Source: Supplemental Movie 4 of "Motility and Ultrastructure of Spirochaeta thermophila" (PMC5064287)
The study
The authors examine swimming and cell shape in this thermophilic, strictly anaerobic spirochete, whose endoflagella lie between the cell body and the outer membrane. They combine light microscopy of live cells at high temperature with electron microscopy.

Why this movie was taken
It is one of several detail movies made to document cell shape during swimming. Live cells of strain DSMZ 6192 are filmed at 65 °C in a closed glass capillary (anaerobic conditions) on a heated light microscope. Single greyscale panel with no fluorescent marker; cells appear as dark lines on a grey background. Endoflagella are not labelled. The paper does not say which of its two heating set-ups was used here, nor identify the pale rings in the background. A printed clock runs from 14:23:17.78 to 14:23:22.15, about 4.4 s over 143 frames (roughly 32 frames per second). No scale bar.

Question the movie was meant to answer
What shape do individual cells have along their length while swimming, and how do they move?

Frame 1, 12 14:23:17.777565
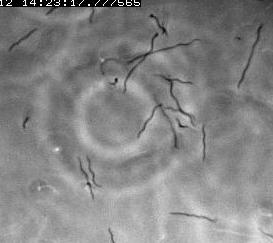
Spirochaeta thermophila swims with motors hidden inside its own envelope. Each cell is a long, thin, flexible protoplasmic cylinder, and its endoflagella run along it beneath the outer membrane. In other spirochetes, the motors sit near both poles, and the rotating filaments make the cell body turn, undulate or bend. Opposite rotation at the two ends, as seen from outside the cell, generally drives directed swimming, while mismatched rotation makes the cell flex in place. The movie asks how this drive shapes the cell along its length, at 65 °C and without oxygen, where this thermophile's metabolism can power its motors.

The cells are not all in one shape. Some are nearly straight with shallow waves, like the long cell lying apart from the others. Others are wavy along much of their length, such as the close pair below the central ring, and several bend sharply or curve into an arc. Such varied bending suggests flexible bodies under uneven load, though a still frame cannot separate active bending from a resting shape. Several cells cross or meet at their ends, perhaps adhering or only overlapping in depth. Short dark profiles are probably cells tilted out of focus, or short cells. Swimming direction and motor activity remain to be seen.

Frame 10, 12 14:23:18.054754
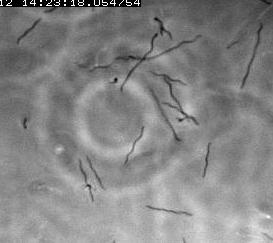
Some cells now show directed swimming while others flex in place. The cell that met its neighbours beside the central ring slides away lengthwise, covering most of a body length in about 0.28 s, and two other free cells cover about half of theirs. They travel in different directions, each roughly along its own axis, so the endoflagella must be driving them rather than a shared flow. The departing cell stays mostly extended, and its shallow waves fade and return as it goes, as expected if the body rolls or undulates, though this sampling cannot resolve handedness or rotation rate.

The crossed and clustered cells barely advance yet keep changing shape. The arc above the ring gives way to a wavy, extended profile within about 60 ms, and one of the close pair straightens, so these bends are not fixed. Their motors are probably turning while the cells are held by the glass or each other, or while the two ends oppose. The departure shows that at least one apparent junction was an overlap or brief contact.

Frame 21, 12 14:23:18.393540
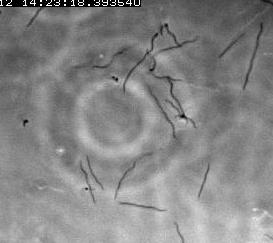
One cell in the tangle above the ring appears to swing part of its body out of the plane of focus. The long profile crossing another cell bends into a deepening S over about 0.2 s, probably as its motors turn against a hold. Within the next 60 ms it no longer reads as one line, leaving a wavy piece, a short piece at the crossing that curls into a hook, and a nearly straight piece beyond. The short piece darkens and thickens as it shortens, as a body tilting toward the line of sight would, so a connecting stretch is probably out of focus. The wavy piece may be a second cell, because the profile looked thicker and darker beside the crossing, as two overlapping bodies would. No cell is seen to snap or divide.

Free swimmers keep their headings. The cell leaving the ring covers roughly 0.8 body length in 0.34 s, close to its earlier pace, and stays nearly straight; it looks longer and curved at the end only because it passes over a stationary dark band in the background. The cell below it and the one to its side advance over half a length, also nearly straight. Steady travel therefore needs no large bends, whereas the held cells flex strongly, probably because constraint or opposed rotation turns motor torque into deformation.

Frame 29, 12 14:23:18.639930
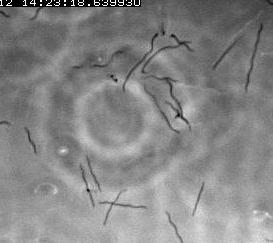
Depth hides parts of the tangled cells and then returns them to view. Within about 0.1 s the hook and the nearly straight piece beyond it rejoin, through a faint round loop, as one smooth arc, which then keeps its sharp lower bend while its far end still flexes. They therefore belong to one cell that had probably looped in depth, and the wavy piece left above the ring is probably a separate cell. A held end with motors still turning would explain the persistent bend.

Depth also accounts for the compact dark profile beyond the ring, which extends into a wavy line within 0.15 s as an end-on cell tips into view.

The swimmers keep their course. The one leaving the ring advances about 0.7 of its length, nearly straight. It crosses another swimmer without visible deflection of either, suggesting that they pass at different depths.

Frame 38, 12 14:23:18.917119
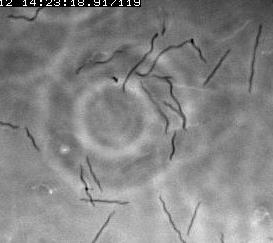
One short cell swims free of the tangle beside the ring. It first appears as a dark knot against a longer cell, where it was probably tilted in depth. It then straightens, slips out between two long neighbours by nearly a body length in about 0.1 s, and almost stalls just outside. A short cell crossing the far end of the arched cell likewise slides outward by roughly 0.7 of its length, so tangled cells can retain thrust and need not be permanently attached.

The arched cell's lower hook is no longer the persistent bend I described: it foreshortens to a dark point, then reappears curving the opposite way within about 0.2 s. That fits a bent end rotating about the cell axis, driven by endoflagella near that pole, although active flexing in depth could look similar.

The two swimmers that crossed separate on unchanged headings, supporting passage at different depths. Both remain nearly straight.

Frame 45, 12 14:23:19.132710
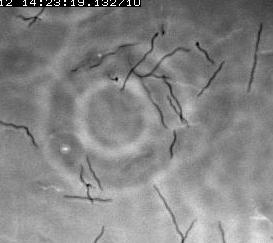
Several apparent single cells now resolve into overlapping neighbours that slide independently. The wavy profile above the ring separates into two staggered lines, and the bent cell at the field's edge becomes a cross as two cells pass. Thrust therefore continues inside these groups. At the arch's far end, the short cell that had been sliding across it parts from the arch, touches it again briefly, then clears it by a short gap. The dark knot at that cell's near end is probably its tip pointing along the line of sight, so this junction too was an overlap or a light touch.

The compact cell beside the ring opens into a hook, then shows a dark point with a thin tail. One part probably points along the line of sight while the free end swings, as endoflagellar torque on a held, bent body could produce.

The straight swimmer below the close pair advances about 0.4 of its length, still rod-like, while neighbours travel in opposing directions, again excluding shared flow. The short cell that escaped the tangle remains stalled but keeps flexing, so losing forward progress does not mean its motors have stopped.

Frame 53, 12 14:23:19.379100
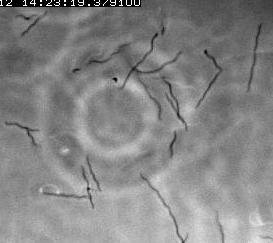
Groups of cells keep coming apart by sliding, so touching does not stop thrust. The crossed pair at the field's edge separates as one cell moves lengthwise along its own axis. On another edge, an apparently single bent cell becomes a fork as one segment slides past the other, most simply two overlapping cells. The reverse happens beyond the arch, where the short cell that left it and a straight swimmer, sliding on different headings, line up tip to tip as a sharp V within about 0.15 s. The corner is therefore a meeting of two cells that only resembles one sharply bent body.

The straight swimmer below the close pair advances about half its length past it, still rod-like. In contrast, the arch flattens in place, and the neighbouring long cell's free end hooks one way, then the other. The compact cell by the ring stays nearly end-on, its thin tail coming and going. These held bodies probably swing in depth under endoflagellar torque, although active bending is not separable here.

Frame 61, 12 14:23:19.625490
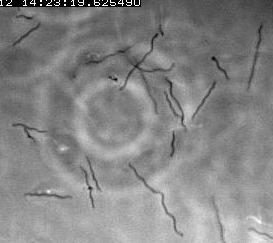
Overlapping cells again prove to be independent swimmers. The V beyond the arch opens at its corner within about 0.1 s, and both cells slide on lengthwise in diverging directions, by roughly a third of their lengths. Neither turns at the meeting, so they touched lightly or only lined up in projection. The fork at the field's edge also keeps sliding apart, while the rod-like swimmer moves beyond the close pair at a steady pace.

The long cell below the ring advances without staying rod-like: its smooth curve gains a sharp bend near mid-length within about 0.1 s, with waves on the trailing half. The two ends may be generating unequal thrust, buckling the middle, but a predivisional cell or two cells end to end would look similar.

The arched cell's free end hooks, relaxes and hooks again in about 0.15 s while its crossing stays put. This repeated motion suggests a rotating bent end driven by endoflagella, although sampling cannot establish the rate or handedness.

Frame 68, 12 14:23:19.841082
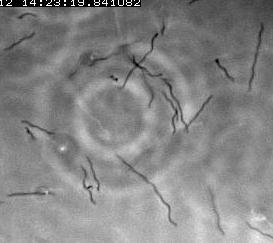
The short cell that had stalled outside the tangle now reverses, which shows that its motors were still able to drive it. It barely shifts for about 0.06 s, then slides back toward its two long neighbours, gaining most of a body length in the next 0.15 s, and ends alongside the nearer one. In other spirochetes reversal requires the motors at both poles to switch rotation, with flexing when they are out of step, so its earlier flexing stall was probably such a transition, though a mechanical hold cannot be ruled out.

The long cell below the ring loses its mid-body bend within about 0.06 s and keeps moving lengthwise, its trailing part still wavy. The bend was thus a brief elastic buckle, although two linked cells could also straighten.

The fork at the edge has opened completely, confirming separate cells. At the crossing, the hooked arm becomes wavy and shorter, by sliding through the crossing or by tilting in depth.

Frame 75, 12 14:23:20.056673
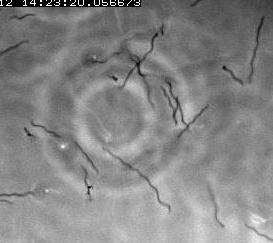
Contact still does not stop the cells swimming. The short cell that reversed toward the tangle keeps going, sliding about half its length farther between its two long neighbours. That is sustained reverse travel rather than a rebound, so the motors at its two poles have probably switched into a new coordinated state. Nearby, the cell that met a long neighbour's end slides past it by about a quarter of its length, turning the V into a crossing. One of the close pair also glides away by about half its length while its partner stays put and shortens, probably by tilting in depth.

At the main crossing, the arched cell's wavy arm keeps shortening over about 0.15 s, curls into a small loop and ends as a stub along the fainter cell below, while a dark piece remains on the far side of the crossing. The arched cell is probably drawing itself through, with tilt in depth adding to the shortening.

The swimmer leaving at the field's edge changes from rod-like to wavy without stopping, so one cell can travel in either shape. The long cell below the ring advances with its leading part smooth and its trailing part wavy.

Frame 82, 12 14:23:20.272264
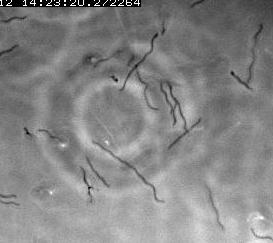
A second cell now reverses: the one that had glided away from the close pair turns back and regains about half its length within about 0.09 s. It stays rod-like and shows no long stall, so a change of direction need not come with visible flexing. In Leptospira, reversals become more frequent when one end enters a gel (PMC7434897), so an obstacle may have prompted this one, though motor switching is not visible.

The long cell below the ring combines bending with steady thrust. It slides on by about a tenth of its length, and while its front stays smooth, its trailing tip points one way, then sideways, then back and sideways again within about 0.2 s. A bent end turning as the body rolls would look like this, although an active side-to-side beat is possible and sampling may hide faster turns.

At the main crossing, the arched cell's stub is gone within about 0.12 s and the dark piece across the crossing blurs, so that cell has probably slid through and out of focus. The fainter cell's lower arm then gains waves and curls into a J in the last 0.06 s, its crossing point fixed, which fits motor torque on a held body.

Elsewhere, the straight cell below the tangle slides roughly a third of its length, still rod-like, and at the field's edge two side-by-side cells move oppositely, one leaving and one entering.

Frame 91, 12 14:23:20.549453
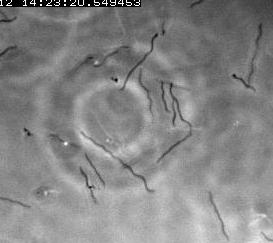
The bent cell at the main crossing now straightens and comes free. Its J opens into a shallow curve within about 0.03 s, then into a wavy line, and by the end its upper end sits just clear of its neighbour. The contact I treated as fixed was therefore a weak hold or only an overlap. The rapid unbending suggests stored elastic strain relaxing or motor torque changing.

Beside the ring, the straight cell slides about 0.4 of its length until its rear end meets the long neighbour's tip, which bends outward to form a rounded corner. The ends may be sticking and pulling, though chance alignment would look alike.

Free swimmers keep travelling as their shape changes. The one farthest below the tangle advances about a quarter of its length, becoming clearly wavy and then straighter. The long cell below the ring moves about a sixth of its length, its front smooth while its trailing tip keeps switching direction. This again fits a rolling, bent rear, though sampling cannot exclude side-to-side beating.

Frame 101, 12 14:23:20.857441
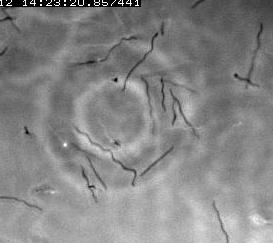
The long cell below the ring slows as bending spreads through its body. Its front advances less than a tenth of its length, and the formerly smooth leading half becomes wavy within about 0.15 s. Farther back, sharp stepped bends form and its end-to-end span shrinks by roughly a tenth. The smooth front is therefore not a fixed feature of this swimmer. Rear thrust may exceed what the front can pull, compressing the body, or a change in front motor rotation may let its waves reappear; tilt in depth could add to the shortening. Its tip still switches direction.

Beside the ring, the straight cell parts from its neighbour's tip within about 0.06 s, then slides away by half its length while still rod-like. The tip extends straight, so the corner was a weak contact or chance alignment.

Above the ring, two pieces line up into one wavy profile as the left one swings round. They may be touching end to end, or be one cell whose middle was out of focus.

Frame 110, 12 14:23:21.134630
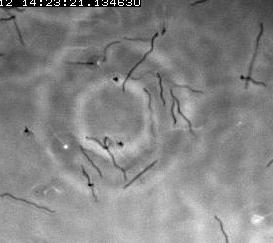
The long cell below the ring collapses in the middle, as its two ends push or are drawn toward each other. Its stepped mid-body bend sharpens over about 0.2 s, then folds into a tight loop within roughly 0.06 s while the rear half straightens. The leading tip retreats as the trailing end keeps coming, and the end-to-end span falls by nearly a third. Opposed thrust would buckle the body this way, and twist from mismatched motor rotation could coil the slack into a loop. Two end-to-end cells, or predivisional halves, sliding past each other would look similar.

The straight cell beside it contacts the trailing tip, then slides on by about half its length, still rod-like, so the contact does not hold it.

Above the ring, the joined profile parts again: its left piece stays put while the curved portion shifts away. This favours separate cells over one, although a stretch tilted out of focus could still connect them.

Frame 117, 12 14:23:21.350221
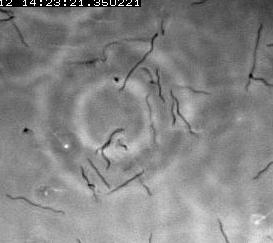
The long cell below the ring winds its collapsed middle into a doubled strand. Its small loop grows into a side arm within about 0.1 s, and a round loop is then visible at the arm's tip before it closes into a thicker, darker arm reaching into the ring. Meanwhile the former leading end shrinks to a stub and the rear arm loses nearly half its length, about what two strands of the new arm would use. This favours one continuous body being fed into a hairpin from both sides, over my alternative of two cells sliding past each other. Opposed thrust could supply the slack, and torque from mismatched endoflagellar motors probably twists the strands together, much as an overtwisted rope coils on itself. The twist itself is not resolved.

Nearby, two rod-like swimmers each advance about 0.4 of their length on converging headings, undeflected. The compact cell beside the winding one opens from a near-point into a short hook as it tips into view.

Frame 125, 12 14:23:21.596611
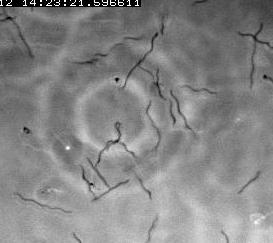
The folded cell at the ring first tightens, then starts to unwind. Within about 0.09 s its stub and rear arm draw into one thick, straight rod, as if nearly its whole length were doubled. By 0.15 s the strands part into a small eye near the free ends. A long arm then splays out, leaving a shorter doubled stalk with an open loop at its tip. The eye and terminal loop support my hairpin reading, and the fold is evidently reversible: motors may have switched rotation, or stored twist and bending strain may be relaxing. The other branch lies where the short hooked cell was, so it is probably that cell touching the fold, although it could be the second strand.

Nearby, one rod-like swimmer advances about 0.4 of its length while its formerly converging neighbour stays almost still, equally straight. Straightness alone therefore does not indicate thrust. Near the field's edge, an entering cell slides across an upright one, turning it into a cross.

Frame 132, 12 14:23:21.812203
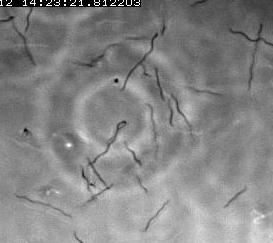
The folded cell keeps its hairpin while its long arm stays extended, so the unwinding has paused partway. Its terminal loop shows as an open ring, narrows to a dark rod within about 0.06 s, reopens wider by 0.12 s, then narrows again. A loop turning about the stalk under endoflagellar torque would alternate face-on and edge-on like this, although it could also be closing and reopening. A short free end briefly hangs beside the long arm and then lies along it, so the fold is probably off-centre, with one strand much shorter.

The other branch separates and slides outward, supporting my reading that it is the short neighbouring cell rather than the second strand.

Elsewhere, thrust continues in both shapes: a rod-like cell far from the ring covers about 0.7 of its length, while the wavy cell entering at the cross keeps advancing. Beside the ring, a mostly extended cell's tip flips from side to side, as a rotating bent end would, with its body barely advancing.

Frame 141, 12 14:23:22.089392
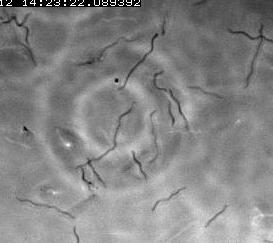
The folded cell opens out completely, confirming a reversible hairpin in one continuous body. Its loop is still open at first, narrows to a thick dark rod by 0.09 s, and about 0.06 s later is a single thin strand reaching across the ring with right-angled corners. Those corners soften over the next 0.12 s into shallow waves. The fast release and slower smoothing suggest stored bending or twist escaping once motor torque no longer held the strands together, although a motor switch could also have driven the opening. The freed strand is roughly a third of the visible length, supporting my off-centre fold.

Above and beside the ring, a nearly straight short cell develops sharp bends and a hooked end within about 0.12 s, as motor torque on a hindered body might cause. The hook runs on from the body as one line, so it is probably the cell's own bend, although a small neighbour fades from view just as it forms and could contribute.

Far from the ring, a rod-like swimmer advances about 0.9 of its length, while a wavy one travels the opposite way by about half, so neither shape dictates thrust.

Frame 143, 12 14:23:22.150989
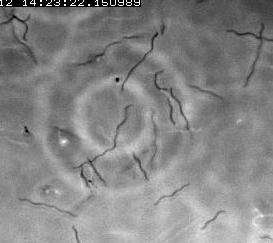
The unfolded cell stays extended while torque keeps reshaping its free end, so the hairpin has left no lasting fold. Its tip inside the ring points obliquely for about 0.03 s, then turns into a sideways hook with a steeper wave behind it, while the opposite end slides outward by only about a twentieth of the visible length. A bent end rolling under its endoflagella would look like this, though an active bend is possible and so brief a view cannot establish rotation.

The two free swimmers below the ring keep travelling in opposite directions, each by roughly a tenth of its length or slightly more. The rod-like one bends at its rear without stopping, so its straightness was also temporary.

Above the ring, the hooked short cell keeps its C shape, and its lower end lies beside the long neighbour's tip, slightly offset from it. The sharp joint there is two cells meeting, while the hook itself is a bend within one body.

Over the whole movie, one flexible cell can be straight, wavy, hooked or even folded, and free cells make directed progress either straight or wavy.

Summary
Spirochaeta thermophila swims by turning endoflagella enclosed beneath its outer membrane. In other spirochetes, opposite rotation of the motors at the two ends gives directed swimming, while rotation in the same sense cancels thrust or twists the body (PMC7225975). Here cells both travel and flex in place at 65 °C. From 17.78 to 18.05, free cells slide along their own axes in different directions, so they swim rather than drift in a shared flow. Crowded or held cells meanwhile flex, hook and tilt in depth, and many apparent junctions later slide apart (19.13–19.63). A short cell stalls for about 0.8 s while still flexing, then travels back the way it came (19.72–20.06), and one of the close pair slides out and back by about half its length (19.87–20.15); motor switching probably underlies both. One long cell advances with a smooth front and wavy rear (20.06–20.55), slows as waves spread (20.86), buckles in the middle (21.13), folds into a doubled strand (21.35) and reopens by 22.09. Opposed thrust and stored twist probably drove this. Endoflagella, rotation and handedness were not visible.

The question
The movie answers partly. Shape is not fixed along the cell: swimmers can be nearly straight (18.05–18.92), wavy throughout, or smooth in front and wavy behind (20.06–20.55), and individuals change between these while travelling. Hooks and sharp bends are most common in hindered cells, and some apparent bends are two cells meeting. Movement is lengthwise, with either straight or wavy bodies (22.09), plus flexing in place and reversals (19.72–20.15). A tip that repeatedly changes direction (20.27–20.55) suggests a bent end rolling with the body. A flat side-to-side beat remains possible, because projection, overlap and about 32 frames per second leave helix, planar wave and handedness unresolved. Without a scale bar, speeds are only in body lengths.

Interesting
1. One cell folds into a hairpin and recovers within about a second (21.13–22.09). It could mean that motor torque can supercoil the body without lasting damage. I am fairly sure of the fold, but not of twisting. High-speed three-dimensional imaging with a labelled cell surface could test it, as could a comparison with paralysed-motor mutants, if these can be made.

2. The long cell crossing the tangle above the ring keeps its middle in the same place throughout, yet its lower tip flips to one side and back between single frames (18.02–18.15, 18.82–18.86, 19.01–19.16). It may be stuck along part of its length while a motor near the free end still turns. I am confident of the fixed middle and moving tip, but not of the cause, since thermal bending or a neighbour could also move it. Faster imaging before and after motor inhibition could tell.

3. Reversals differ in form. The short cell reverses after a long flexing stall (18.89–19.84), whereas the cell in the close pair turns back within a few frames while rod-like (20.06–20.15) and makes a similar excursion later (20.98–21.29). A stall may reflect poles out of step or a mechanical hold. In Leptospira, reversals increase when one end is in a gel (PMC7434897), so obstacles could prompt them here. I am sure of the movements, less so of the causes. Tracking isolated cells with a marked pole could test this.

